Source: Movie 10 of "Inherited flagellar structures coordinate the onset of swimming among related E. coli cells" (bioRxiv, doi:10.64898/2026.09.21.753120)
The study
The authors grow E. coli K-12 MG1655 in a mother machine, a microfluidic chip with narrow dead-end trenches holding lines of related cells, and follow flagellar gene expression, flagellar assembly and the start of swimming over generations.

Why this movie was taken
It shows the ΔflgM mutant, which lacks FlgM, the anti-sigma factor that binds the sigma factor FliA. Both rows are greyscale. Top: mLemon-FliM, a fusion to a C-ring protein; foci are used to mark hook-basal bodies. Bottom: PclassIII-sCFP3A, a transcriptional reporter for FliA-dependent late (Class III) genes. The rows are presumably the same trenches in two channels. The trenches have traps: small side ports whose opposing flow holds swimming cells in place. Cells receive conditioned medium (filtered from a grown culture); whether 0 min is the switch is not stated. The printed clock runs 0 to 468 min over 79 frames, about 6 min apart. Scale bar 10 µm.

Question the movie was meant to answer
Without FlgM, how do FliM signal and Class III reporter expression vary over time and between cells and trenches?

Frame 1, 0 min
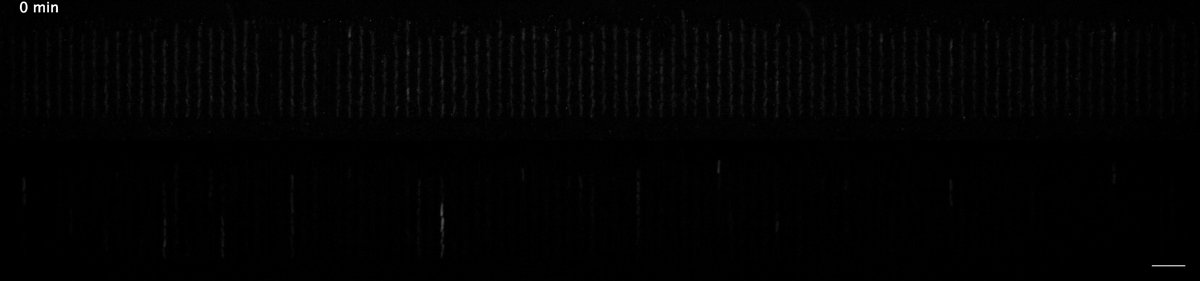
In *E. coli*, flagella are built in order. FlhDC switches on Class II genes, which encode the hook-basal body, including the C-ring protein FliM, as well as FliA and FlgM. FlgM normally holds FliA inactive until a finished hook-basal body exports FlgM from the cell, and the freed FliA then drives Class III genes for the filament, motor force generators and chemotaxis. These ΔflgM cells lack that checkpoint, so FliA should be able to act as soon as it is made, without waiting for assembly. The movie tests whether Class III expression then becomes constant or still varies with the supply of FliA from upstream.

At the start, most lineages are nearly silent for Class III even without FlgM. The reporter is clear in only a scattered minority of trenches, with one lineage far brighter than the rest. Its signal runs along stretches probably several cells long, as expected if sisters inherit stable sCFP3A or a shared expression state. mLemon-FliM is faint in nearly every trench, possibly partly autofluorescence, and few distinct foci can be resolved, so hook-basal bodies cannot be counted here. Losing the anti-sigma factor therefore does not by itself keep every cell on, probably because FliA is scarce in most of them. Swimming cannot be judged from one frame.

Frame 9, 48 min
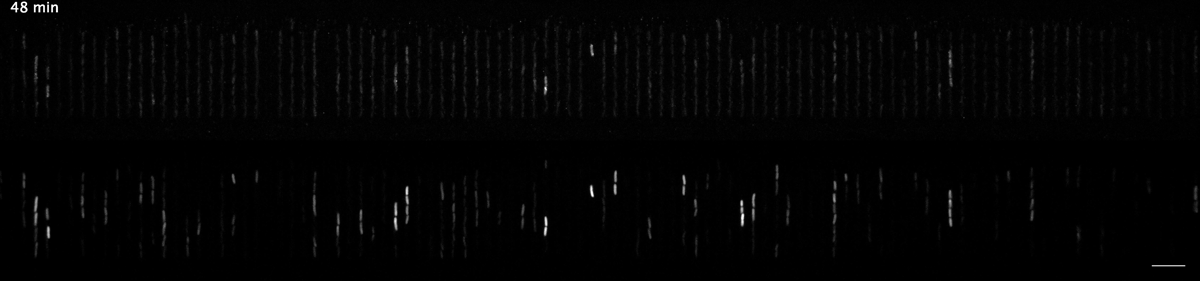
Many cells are now switching Class III genes on, each on its own schedule. PclassIII-sCFP3A rises gradually, mainly after about 18 min, and by 48 min marks short runs in dozens of trenches while neighbours stay dark. Without FlgM, then, onset is still not uniform, although all cells share the conditioned medium.

mLemon-FliM brightens in several of the same cells, so Class II and III are probably rising together as FlhDC activity supplies FliA. FliA can also transcribe FliM's own operon, but its net effect there is unclear (PMC4183435). The brightest starting lineage gains about a third in reporter by 18–24 min, then its brightest cells reach the mouth and leave.

Some strongly induced cells already move faster than growth allows. One column slides about 6 µm outward at 42 min, baring its closed end, and is back against it by 48, while neighbouring columns stay put. In another trench two closed-end cells, among the brightest for FliM, separate at 42; by 48 only one remains, near the mouth, in an otherwise empty trench. Swimming thrust is likely, since an array-wide flow change should have moved the neighbours too.

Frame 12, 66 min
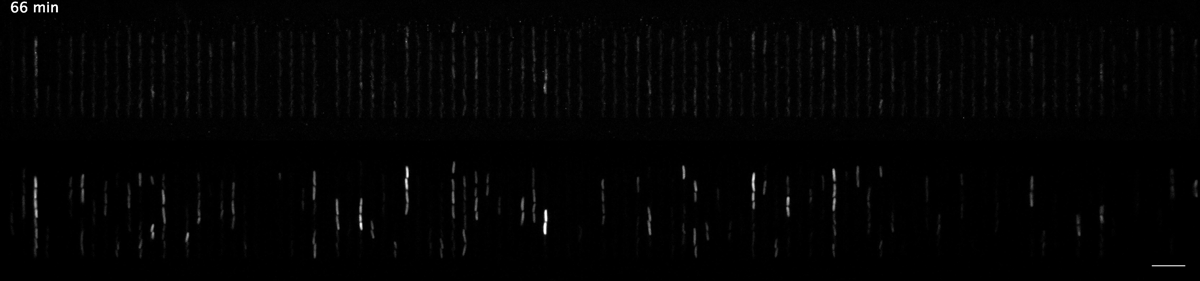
Class III expression keeps building in lineages that stay put, while several strongly expressing cells leave their trenches. Three PclassIII-sCFP3A-bright runs present at 54 min are gone by 60, and a fourth, one of the most intense for both signals, goes between 60 and 66. The trench left near the mouth with a single cell is empty by 54. Stable sCFP3A should fade by dilution over generations, so loss within 6 min points to departure rather than promoter shutdown. Growth would push cells out gradually from the mouth, so swimming is a reasonable reading of these mid-trench losses, though flow could contribute.

The departing runs carry mLemon-FliM above the level of their neighbours, in some several times higher, and it disappears with them. That fits cells with many C-rings being the ones able to leave, although some other reporter-bright cells remain weak in FliM.

Remaining runs brighten and lengthen; one pair becomes about four cells. In another four-cell run, the two cells nearer the mouth brighten most, so relatives have diverged despite shared inheritance.

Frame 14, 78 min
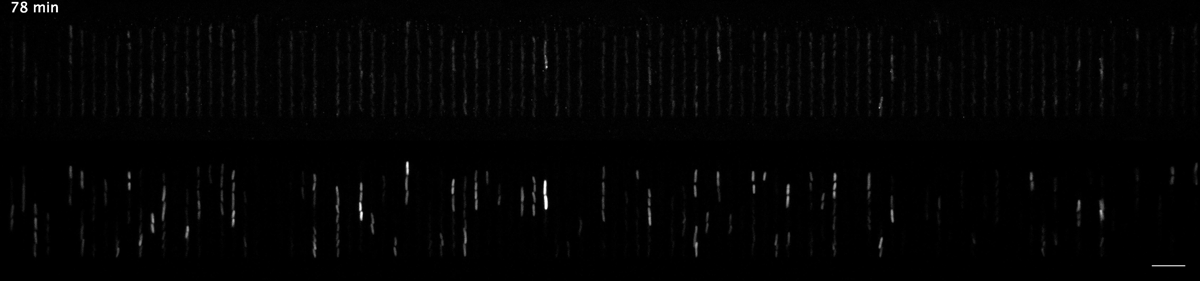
The cells are still inducing Class III genes, but growth, division and departure keep reshaping which on-state lineages remain. The brightest pair keeps its intense PclassIII-sCFP3A signal and strong mLemon-FliM, with a compact spot near the deeper end that may be a cluster of hook-basal bodies. The pair had held its place from 48 to 66 min; its leading end then moves about 4 µm toward the mouth by 72 and another 5 µm by 78, leaving a gap behind. Each cell lengthens by only about a fifth, so growth cannot supply that distance; thrust or local flow probably moved them. FliM and reporter rise together in a few other trenches, supporting joint Class II and III activation.

Elsewhere bright cells divide into similarly bright daughters, as expected when sCFP3A is partitioned. One long, bright lineage loses most of its outer cells between 66 and 72 min. FliM-channel signal disappears from the same stretch, which strengthens the case for departure over promoter shutdown. Swimming is possible, but flow could also clear them. Single losses at other mouths fit ordinary growth-driven expulsion.

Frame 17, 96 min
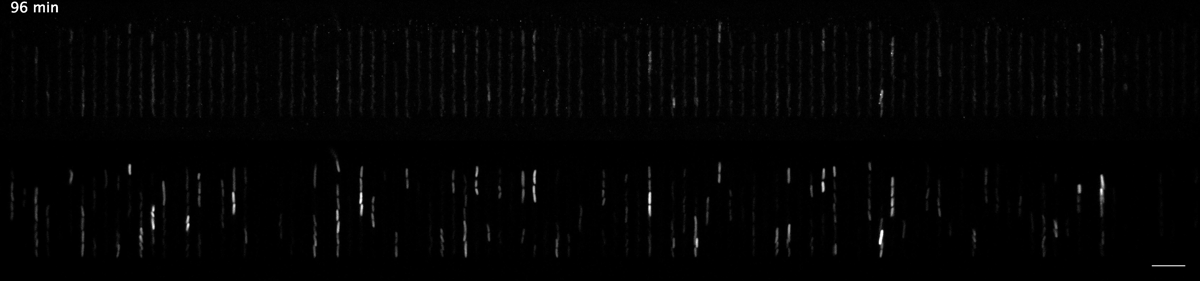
Class III expression keeps rising in several lineages while cell departure removes some of the strongest. The intense pair that had been sliding toward its mouth vanishes between 78 and 84 min with its compact mLemon-FliM spot, and the outer stretch of its trench empties while dim cells at the closed end stay. Dilution cannot clear stable sCFP3A that fast, so the pair almost certainly left, perhaps by swimming.

Exits are partly visible elsewhere. Cells protrude from trench mouths and appear bent or blurred by channel flow, one reporter-positive at 90 min and another at 96. Others show only in the FliM channel, so low-reporter cells leave too, and departure alone is no proof of motility. One bright outer pair disappears one cell at a time as its lineage shifts outward, as growth-driven expulsion predicts.

The cells that stay still induce on their own schedules. A deep-end pair brightens strongly, with clear mLemon-FliM, and a previously dark deep cell switches on gradually after 78 min. Many trenches stay dim, so FliA supply probably remains limiting without FlgM.

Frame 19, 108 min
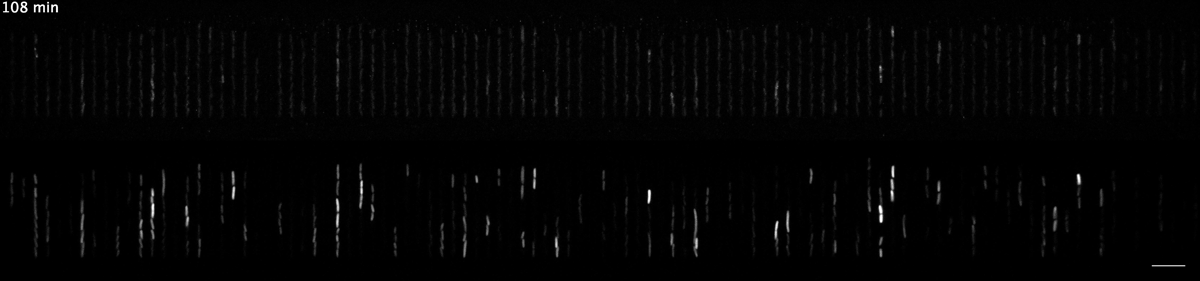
Cells that stay put are still ramping up Class III transcription, and the column order is now breaking in ways growth alone cannot explain. Two neighbouring deep cells brighten steadily in PclassIII-sCFP3A; one also gains mLemon-FliM, fitting joint Class II and III activity. A four-cell lineage brightens as it is pushed outward, then loses its outermost cell by 108 min, as growth-driven expulsion predicts.

The most intense deep lineage behaves differently. By 108 min it resolves into two similarly bright sisters, and between 102 and 108 min they move roughly 5 µm toward the mouth together with their dim outer neighbour, carrying strong FliM signal with them. A gap about one cell long opens behind them where the next cell had been close by, too fast for a new dark cell to have grown there. The column probably slid, through swimming thrust or flow; two stills cannot separate these.

Several bright outer cells elsewhere disappear within one interval, including the protruding one, while many trenches remain dim.

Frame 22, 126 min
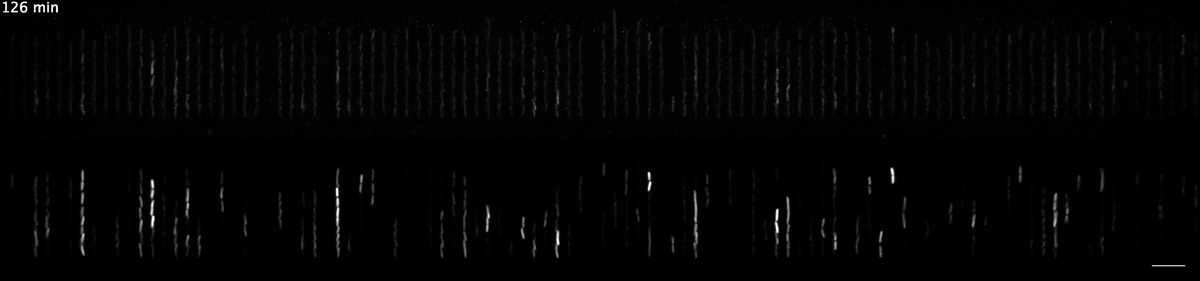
Class III-on lineages are now separating into those that stay and amplify and those that leave. The sliding sister pair and its dim outer neighbour are gone by 114 min, along with their mLemon-FliM. FliM-channel signal then persists mainly at the deep end, so that trench has largely emptied, supporting the earlier reading of a moving column. In the same interval a second trench with FliM-rich deep cells falls from about 23 to 5 µm of occupied length, keeping only its deepest reporter-positive cell; the dim relatives ahead of it leave too. Swimming thrust or flow could each explain these.

The lineage beside the first of these trenches instead falls from three cells to two to one, and the survivor constricts at the mouth, fitting stepwise loss through growth. Another pair brightens in both PclassIII-sCFP3A and FliM until 120 min, then both cells vanish from near the mouth by 126, again departure rather than shutdown.

Cells that stay keep growing: one moderate expresser lengthens by about a third and divides without obvious dimming, so reporter synthesis probably keeps pace with dilution. One deep lineage becomes a long run of similarly bright relatives, showing an on-state sustained across division. Many trenches remain dim, so onset stays heterogeneous without FlgM.

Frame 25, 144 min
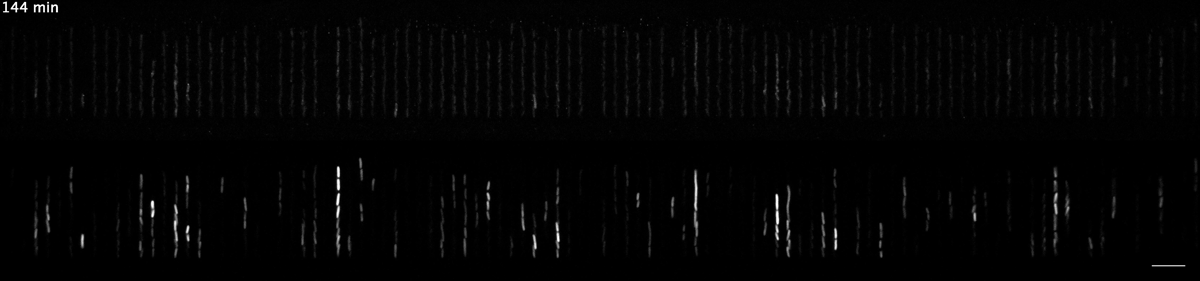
Class III expression is still building in cells that stay, but some of the largest on-state families are now leaving as blocks. One trench filled with PclassIII-sCFP3A-bright relatives first loses cells at the mouth. A gap of about 4 µm then opens ahead of its deepest cell, and by 144 min the four cells beyond the gap are gone within one interval, leaving only that deepest cell. mLemon-FliM is lost from the same stretch, so the cells departed. Nearby, four of five bright cells vanish between 132 and 138 min; the remaining cell, now constricting into two, sits several µm closer to the mouth. Growth is too slow for this, so swimming thrust or flow probably helped.

Not every moving cell escapes. The two cells left at the closed end of a trench that emptied earlier separate by 138 min and by 144 lie about 12 µm nearer the mouth, with bare trench behind them, yet both remain inside.

Close by the emptying families, another lineage brightens strongly, with FliM rising too. In its neighbour, deep cells intensify while an outer group of likely relatives dims, so FliA activity probably diverges even within a trench.

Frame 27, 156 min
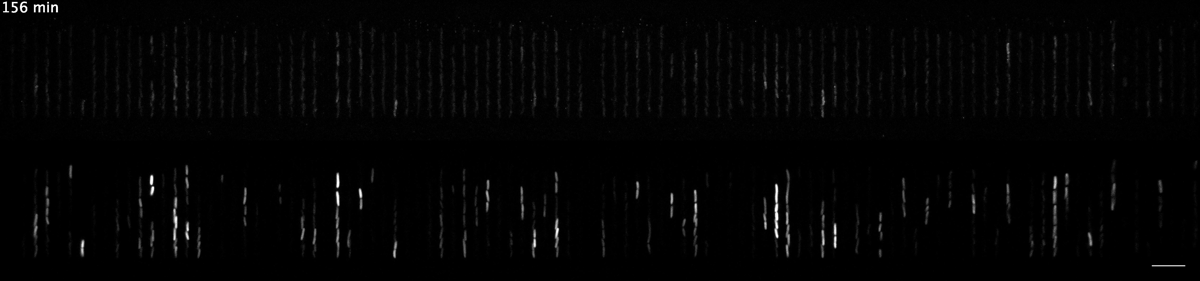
Stationary cells still outpace reporter dilution, and Class II and III outputs differ in balance even without FlgM. In the brightest central trench, four PclassIII-sCFP3A-positive cells become five as one divides; the run lengthens by roughly a sixth without visible dimming, though saturation hides rates. Its neighbour goes from two cells to three, with the deepest brightening.

Elsewhere one cell gains strong mLemon-FliM while its reporter rises only moderately. Removing FlgM therefore does not fix the ratio between these outputs; Class III may lag while FliA and mature sCFP3A accumulate, though differing promoter activity or reporter kinetics could also contribute.

Departure continues. A long, bright mouth-side stretch partly divides by 150 min, then loses its outer several µm by 156, along with FliM signal, consistent with expulsion. In another trench, a bright cell divides and the sister pair then shifts about 5 µm toward the mouth in one interval, leaving a gap in reporter signal behind. Growth is probably too slow for that, so thrust or flow likely contributed.

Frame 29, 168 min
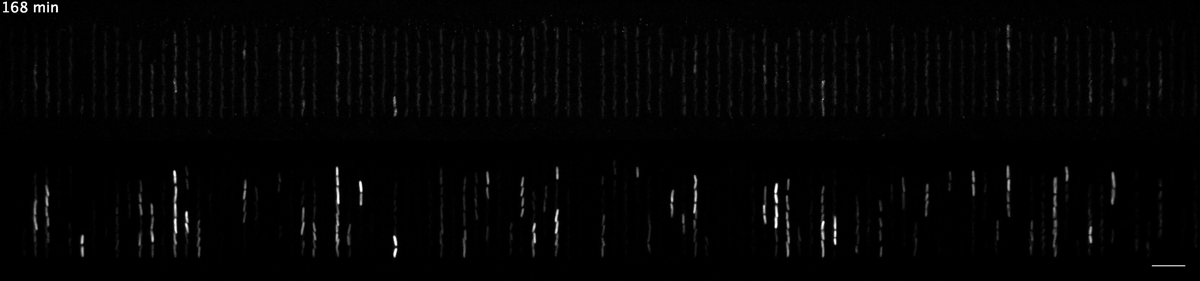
Class III output now catches up with Class II in the deepest cell of one trench. It already had strong mLemon-FliM but only a moderate reporter at 156 min; by 168 it has divided into two intensely PclassIII-sCFP3A-positive daughters that remain FliM-rich. This supports a lag while FliA and mature sCFP3A accumulate, so some of the earlier imbalance was probably a matter of timing.

The sister pair that had shifted toward the mouth is gone by 162 min, along with nearby FliM signal, while moderately bright cells deeper in the trench persist and advance. In an adjacent lineage, cells packed partly side by side at 156 min form a single file by 162. Its outer dim cells are missing, and a very bright cell lies near the mouth, several µm beyond the former bright block. Thrust, flow or release of crowding could explain this; the lineage then keeps lengthening and dividing without dimming.

Elsewhere, a long reporter-positive cell protrudes and bends in the channel flow, then disappears by 168 min, so flow can help remove cells whether or not they swim.

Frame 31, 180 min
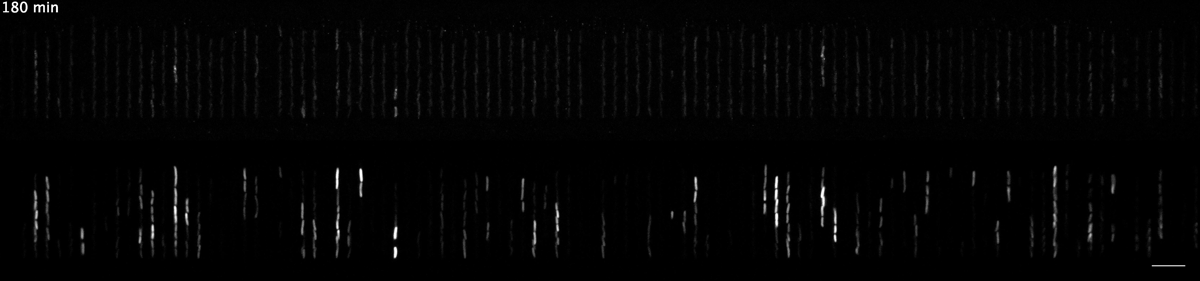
One on-state lineage now detaches as a whole column, the clearest mass movement so far. Until 174 min its brightest PclassIII-sCFP3A cells advance only modestly; by 180 they lie about 8 µm nearer the mouth, partly side by side, and some dim outer relatives are gone. mLemon-FliM moves with them and the closed end behind becomes dark in both channels. Growth cannot drive that jump and leave vacant space behind it, so swimming thrust probably contributed, although a local flow or pressure change remains possible.

Next to the steadily bright central lineage, which divides from four cells to about five without dimming, a row of probable relatives advances about 3 µm and divides while its brightest cells stay at about the same level from 168 to 180 min. Since growth dilutes sCFP3A, that steadiness means FliA-dependent synthesis is roughly matching it there. Elsewhere the two FliM-rich deep daughters stay intense for Class III as their mLemon-FliM weakens by about a quarter, so Class II may already be declining while stable reporter persists. Other families still thin from the mouth.

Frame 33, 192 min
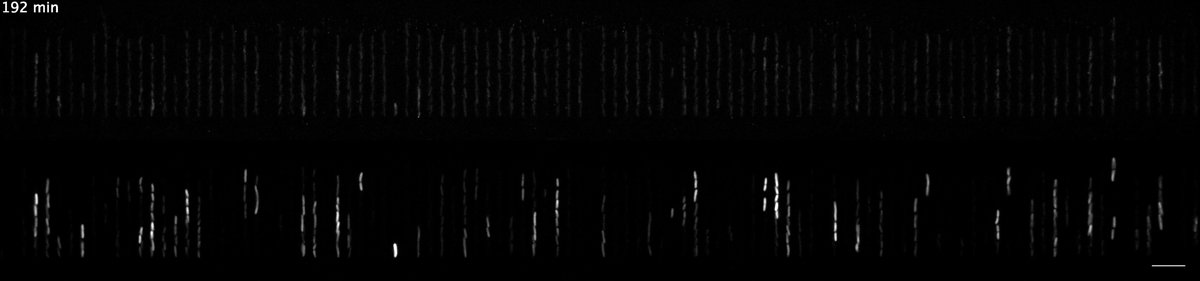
Class III-on families are now being lost faster than they were amplifying, although the surviving cells keep transcribing. The column that had detached from its closed end is gone by 186 min in both channels, completing its departure. Of the two FliM-rich deep daughters, the outer one has left by 186 min with its mLemon-FliM; its sister stays at the closed end, intensely PclassIII-sCFP3A-positive. The trench ahead is largely empty, so similar reporter levels did not mean similar fates. Swimming could explain the difference, but so could position or flow.

Another FliM-rich family shortens by 186 min, then loses its remaining bright block and FliM signal by 192, leaving dim deeper relatives. The central lineage instead advances and lengthens to about five cells, then loses its outer end while staying bright, fitting growth and expulsion. In its neighbour, only two bright cells remain by 186 min; both then appear to constrict and separate by about 2 µm. One FliM- and reporter-positive cell now protrudes from its mouth, so another exit is under way.

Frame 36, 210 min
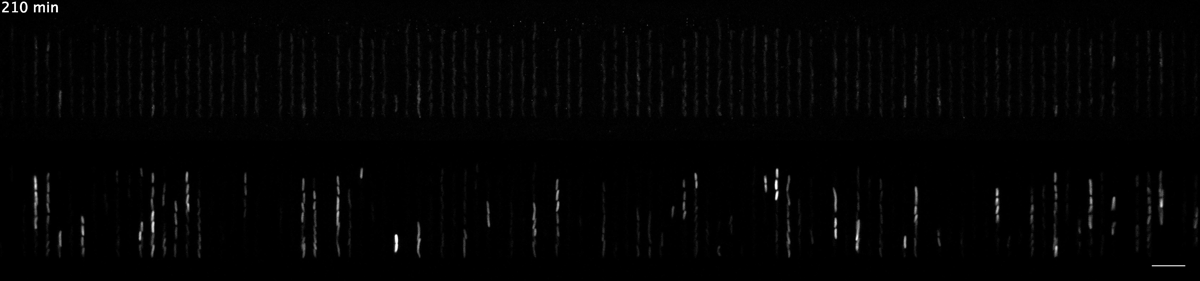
Class III expression is still being switched on from silence in some cells. One deep cell, dark for the reporter at 192 min, shows faint mLemon-FliM and PclassIII-sCFP3A by 198; FliM is distinct by 204, while the reporter keeps rising to 210. With no FlgM, this fits FliA acting almost as soon as Class II genes fire, the remaining lag probably being sCFP3A build-up and maturation.

The surviving daughter at the closed end grows by about a quarter and stays saturated for Class III while its mLemon-FliM weakens, extending the earlier sign that Class II declines first. In another family, a long outer cell elongates by about a quarter, undivided, and dims relative to its two inner relatives, as dilution outpacing synthesis would predict.

The central family drops from five cells to three by 204, consistent with mouth loss. Next to it, one separated pair disappears by 198; the remaining pair then jumps about 5 µm toward the mouth, too fast for growth, so thrust or flow is likely.

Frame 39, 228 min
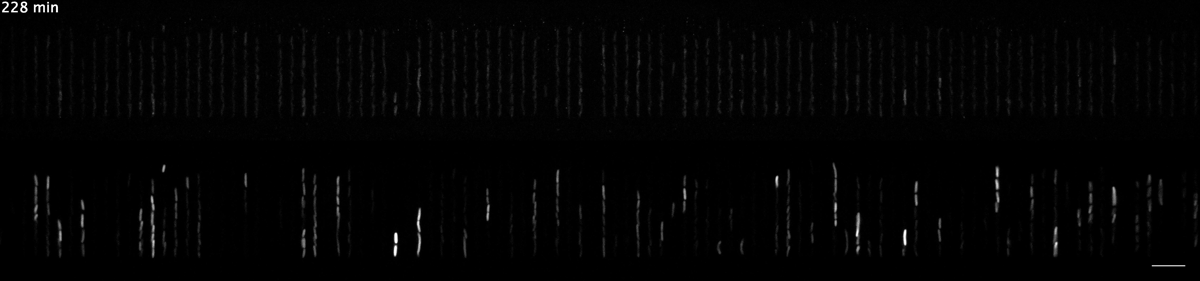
The cells are still starting new Class III programmes at closed ends while older on-state families drain from the mouths. The deep cell that had recently come on from silence keeps strong mLemon-FliM as its PclassIII-sCFP3A climbs to near saturation by 228 min and it lengthens, again fitting a reporter that trails Class II. Close by, another deep cell emerges from darkness around 216 min, and a dim one brightens modestly and divides. Without FlgM, onset is thus still scattered in time.

The surviving FliM-weak daughter divides by 222 min into two equally bright cells, so the on-state outlasts the fall in FliM, partly through inherited reporter. The long, dimming outer cell finally divides, and its inner relatives now fade too, as falling FliA activity plus dilution would predict.

The central family shrinks from three cells to two to one, fitting expulsion, whereas the pair beside it vanishes between 222 and 228. Another reporter-positive cell has just moved beyond its mouth, an exit caught directly, though motility remains unproven.

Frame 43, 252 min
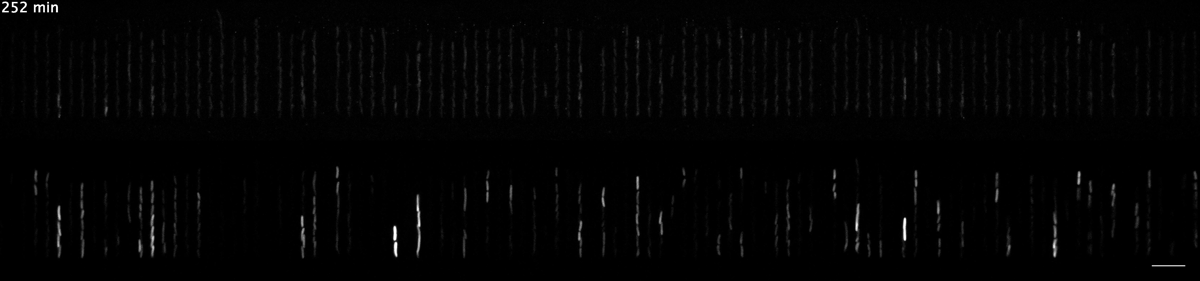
Class III synthesis is still outrunning dilution in several cells, and mLemon-FliM again marks a cell whose reporter rises later. In one advancing pair, a compact FliM spot is clear by 234 min and moves outward with it. The pair's outer member becomes distinctly PclassIII-sCFP3A-bright by 252 and appears to constrict, while the inner one dims. This fits a Class II-to-III lag with relatives diverging, though the last step is abrupt enough that focus or cell tilt could contribute.

The near-saturated deep cell lengthens by more than half without dividing or visibly dimming, even as its FliM weakens. The two saturated closed-end daughters also keep growing, so high reporter again outlasts FliM.

Departure continues. One long cell grows by about a third and brightens until 246 min, reaches its mouth, and is gone by 252. A nearby four-cell family thins to two, fitting stepwise expulsion. A reporter-dark cell also protrudes from 240 min, so reaching the exit does not require strong Class III expression.

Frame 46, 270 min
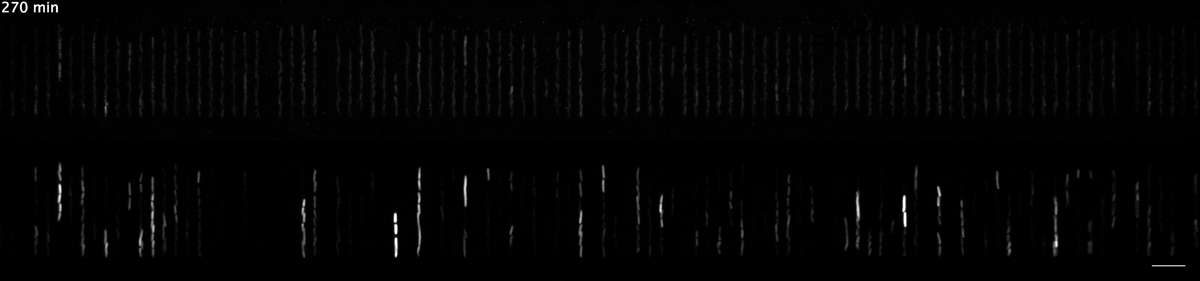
A whole on-state column now leaves its closed end. The PclassIII-sCFP3A- and mLemon-FliM-bright family near one edge of the array fills its deep half until 264 min, then by 270 lies about 8 µm nearer the mouth, with roughly 11 µm behind it dark in both channels. Growth cannot vacate that space in 6 min; swimming thrust probably contributed, though flow remains possible.

In a nearby trench, a deep cell that already had strong mLemon-FliM at 252 min, but a dim reporter, becomes clearly reporter-positive by 264–270. This again supports Class III output trailing Class II even without FlgM. Elsewhere, a moderate cell approaches saturation by 270 as its FliM rises too.

The long saturated cell finally divides by 264 into equally bright sisters, and the two closed-end daughters become three cells, as inherited sCFP3A plus probable continued synthesis predict. The FliM-marked outer cell of the diverging pair is gone by 258 with its FliM signal, while its dim relative remains.

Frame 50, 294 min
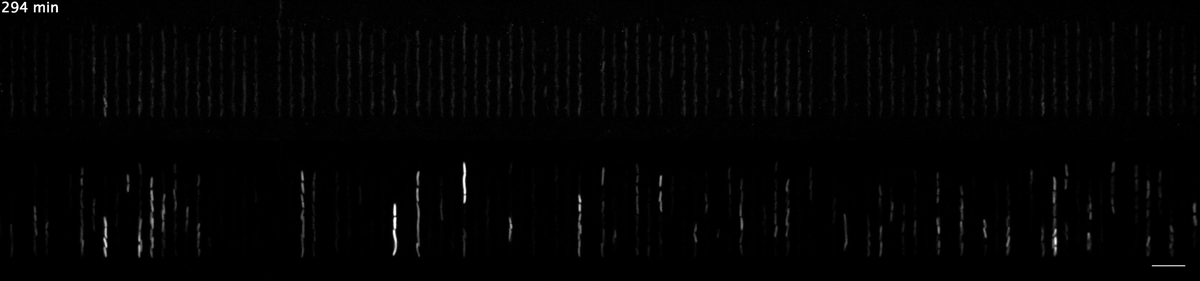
Departure now removes one of the strongest mid-trench on-state families and clears two whole columns, while cells that stay keep transcribing Class III genes. The saturated pair lengthens by about a fifth to 288 min as its outer member divides, then all three cells vanish by 294. Their mLemon-FliM signal falls too, and a dim cell behind shifts several µm outward. Dilution cannot do this. Nearby, a long bright cell jumps about 5 µm toward the mouth by 276 and is gone by 282, leaving its trench largely dark. The column that left its closed end by 270 is gone by 276.

The saturated closed-end sisters move differently: a gap of about 4 µm opens at 276 and closes by 282. Growth cannot pull cells back inward, so swimming or fluctuating flow probably moved them.

Another saturated cell lengthens by about 40% without dimming, so synthesis probably matches dilution. A nearly dark deep cell also switches on and appears to divide, so onset remains staggered without FlgM.

